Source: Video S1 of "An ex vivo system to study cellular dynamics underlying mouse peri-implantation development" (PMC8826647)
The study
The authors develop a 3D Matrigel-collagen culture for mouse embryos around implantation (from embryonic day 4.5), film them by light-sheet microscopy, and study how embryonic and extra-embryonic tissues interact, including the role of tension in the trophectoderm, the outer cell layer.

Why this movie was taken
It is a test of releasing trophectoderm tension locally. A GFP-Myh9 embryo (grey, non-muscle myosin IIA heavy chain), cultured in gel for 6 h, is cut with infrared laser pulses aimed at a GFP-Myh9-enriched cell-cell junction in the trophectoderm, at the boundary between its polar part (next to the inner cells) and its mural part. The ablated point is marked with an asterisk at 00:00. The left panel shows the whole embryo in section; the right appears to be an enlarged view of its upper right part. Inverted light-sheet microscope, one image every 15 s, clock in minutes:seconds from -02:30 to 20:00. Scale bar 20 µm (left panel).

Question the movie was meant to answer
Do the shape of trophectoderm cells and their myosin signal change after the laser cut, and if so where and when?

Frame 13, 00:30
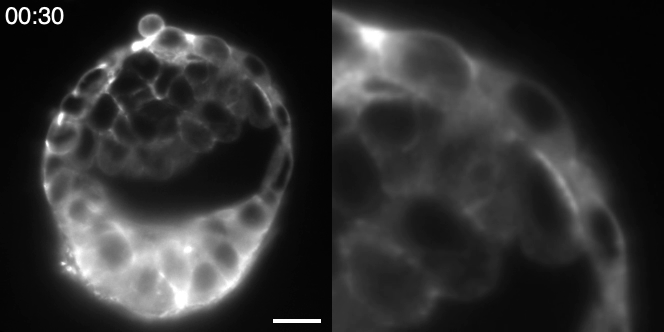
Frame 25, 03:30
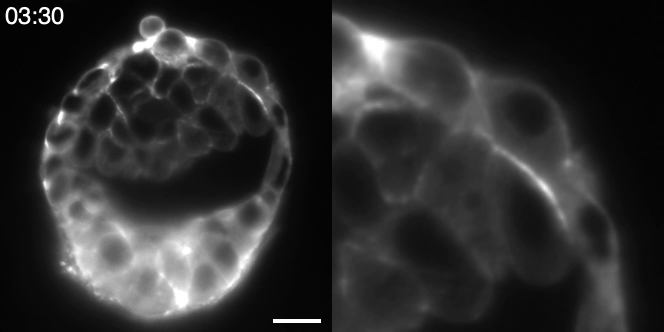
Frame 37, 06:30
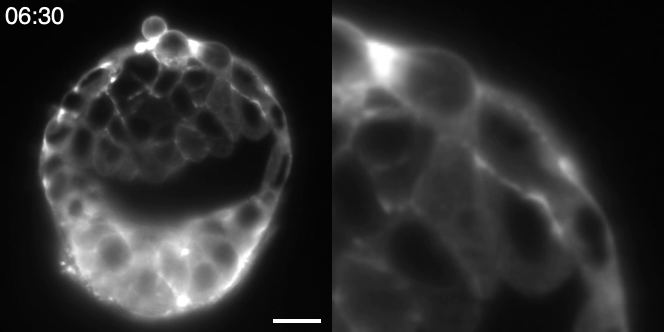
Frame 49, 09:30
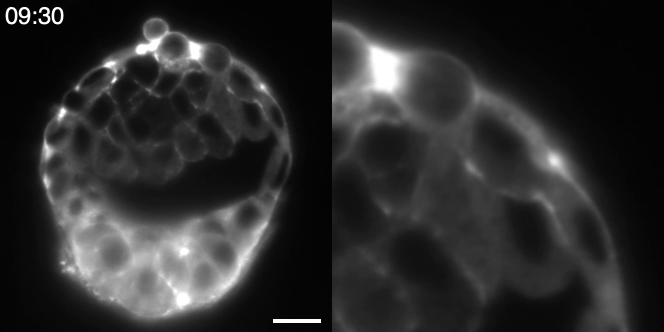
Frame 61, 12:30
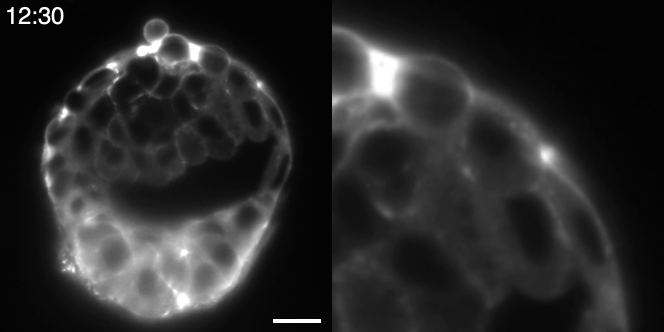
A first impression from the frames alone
Myosin seems to switch faces: the inner border brightens first, then fades as the outer cortex loads. Seen: a sharp GFP-Myh9 line marks the inner border from the cut frame and is strongest around 03:00. It fades and breaks while the outer cortex brightens to about 09:30 and the outer surface shortens. Inference: the cell, or the inner cell beneath it, may first reinforce the inner interface when lateral tension is lost. Constriction could then start as myosin is released there and builds up apically. In other epithelia, loss of basal myosin together with apical gain helps cells change shape. The background predicts a change at the cut junction, not a sequence at the inner border. Weak point: the line appears in the same 15 s step as a possible plane shift, so only its later rise and fall supports recruitment.

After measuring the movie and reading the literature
Myosin brightens inside first, then outside, after cut
In one filmed mouse embryo, after a laser cut in the outer layer, the motor protein myosin built up for about three minutes on the border between the cut region and the inner cells while the outer surface was dim and bulging, and then faded there as the outer surface brightened and pulled in.

First, the limits: this is one border, in one cut, in one embryo, in one plane. The decisive tests (neighbouring slices before the cut, mosaic labelling, a sham pulse, the other embryos) cannot be run from the published files.

Within that, the pixels support the sequence the first reader described. Next to the cut, a myosin line on the border between the polar trophectoderm cell and the inner cells doubled in contrast between 00:00 and 03:00 (43 to 94), and its summed excess rose 2.2-fold, in all three parts of its length. It fell to about a third of its peak by 10:00. The outer cortex was dimmest at 01:15-02:30, rose from about 03:15, and reached its highest traced value at about 08:00-10:00. While the inner line rose, the outer edge bulged outward by about 1.1 um; it moved inward once outer myosin returned. The first reader did not mention the bulge.

Bleaching works against the rise, and the line is not saturated. Across 122 tiles of the upper embryo the median changed 0.95-fold; the line's own tile rose from 0.7 to 17.0. However, 16 tiles rose at least 1.5-fold, some far from the cut with small absolute gains, so a ratio alone is not specific. The abrupt jump at frame 11 means the line's first appearance proves nothing, and slow rotation into view is not excluded.

The mechanism is untested. The line runs under the trophectoderm cell across more than one inner cell, and another face of the adjoining inner cell stays dim, which favours the trophectoderm cell's base. Yet its last stretch clings to one inner cell. Nor is it release first, constriction after: outer loading starts at the inner peak, and much of the inner loss comes during inward movement. An injury cycle (swelling, then a rebuilt, contracting cortex) is a strong rival, although the authors say they excluded swelling cells.

The paper reports apical shortening and cell lengthening. Its Fig. 1F and the Fig. 1I kymograph show the inner line appearing, moving in and fading in this embryo, but I found no comment on it and no intensity plot there or in the supplements read. Basal loss with apical gain is known from Drosophila, where it is needed for furrowing. What remains new, in a limited search, is the brief inner build-up after a cut. The authors' five-slice stacks from six embryos could settle whether it is real and repeats.

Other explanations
1. Tissue moving through the plane (20-25%). For: abrupt local jump at frame 11; one displayed plane; small ridge gains also far from the cut; 5 slices 1 um apart were taken but are not available. Against: frames 11-12 are stable (0.990-0.998), then a smooth 3-min rise in 3 of 3 parts of the line, far larger than in other listed tiles. 
2. Injury or bleb-like cycle rather than tension release (about 45% as main trigger; compatible with the sequence). For: swelling while outer myosin is low, then a cortex returns and retracts, with a very bright junction spot. Against: Methods say blebbing, swelling or bursting cases were excluded; ordinary blebs take 10-30 s out and 1-2 min back, slower here. 
3. The inner cell or cells own the line (about 40%). For: lasting stretch hugs one inner cell. Against: line crosses several inner cells; another face of that inner cell does not brighten, though a contact-only response is possible. 
4. Same myosin squeezed into a shorter contact (<10%): integrated excess doubled and the traced bright part did not shorten (72 to 94 px). 
5. Bleaching, gain or saturation as cause of the rise (<5%): checks.

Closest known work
Nearest opened: PMC6276876 (passages), Drosophila ventral furrow: myosin builds apically while basal myosin drops 5-fold in the mesoderm, and keeping basal myosin blocks invagination. Same: basal loss with apical gain while cells lengthen. Left as new: the transient inner RISE before the loss, after a cut, in mouse trophectoderm (1 embryo). 
PMC13630385 (opened, passages): Ciona siphon; lateral actomyosin shifts apically before the first invagination. Same: shift between faces. Differs: lateral, over hours, no cut. 
PMC4632591 (opened, passages): bleb expansion without cortex, then cortex re-formation and retraction. Same: order at the outer surface. Differs: faster, single cells, no inner face. 
PMC6686005 (opened, passages): high actomyosin at the mouse polar/mural boundary and later apical constriction; no cut or basal sequence in passages read. 
PMC7816124 (opened, passages): fixed mouse embryos, pMyosin-II up in polar trophectoderm around implantation; no live sequence in passages read. 
PMC11001887, PMC7263567 (not opened, abstracts): basal actomyosin in Drosophila follicle cells.

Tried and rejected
Pre-cut ridge trace (frames 1-10) ran along the outer band in a different view; dropped. Apical chord was hand-keyed and smooth by construction, and the traced outer length shares those endpoints; neither is used as evidence. Contour-offset bulge measure jumped between frames; rejected, replaced by the line-scan edge. High-percentile intensities on left and ICM areas include junction spots; too coarse. A >=1.5-fold tile criterion was not specific, because weak ridges give high ratios and structures move through fixed tiles: 16 of 122 passed; absolute gain is reported instead. Whole-embryo lateral drift was under about 1 px.

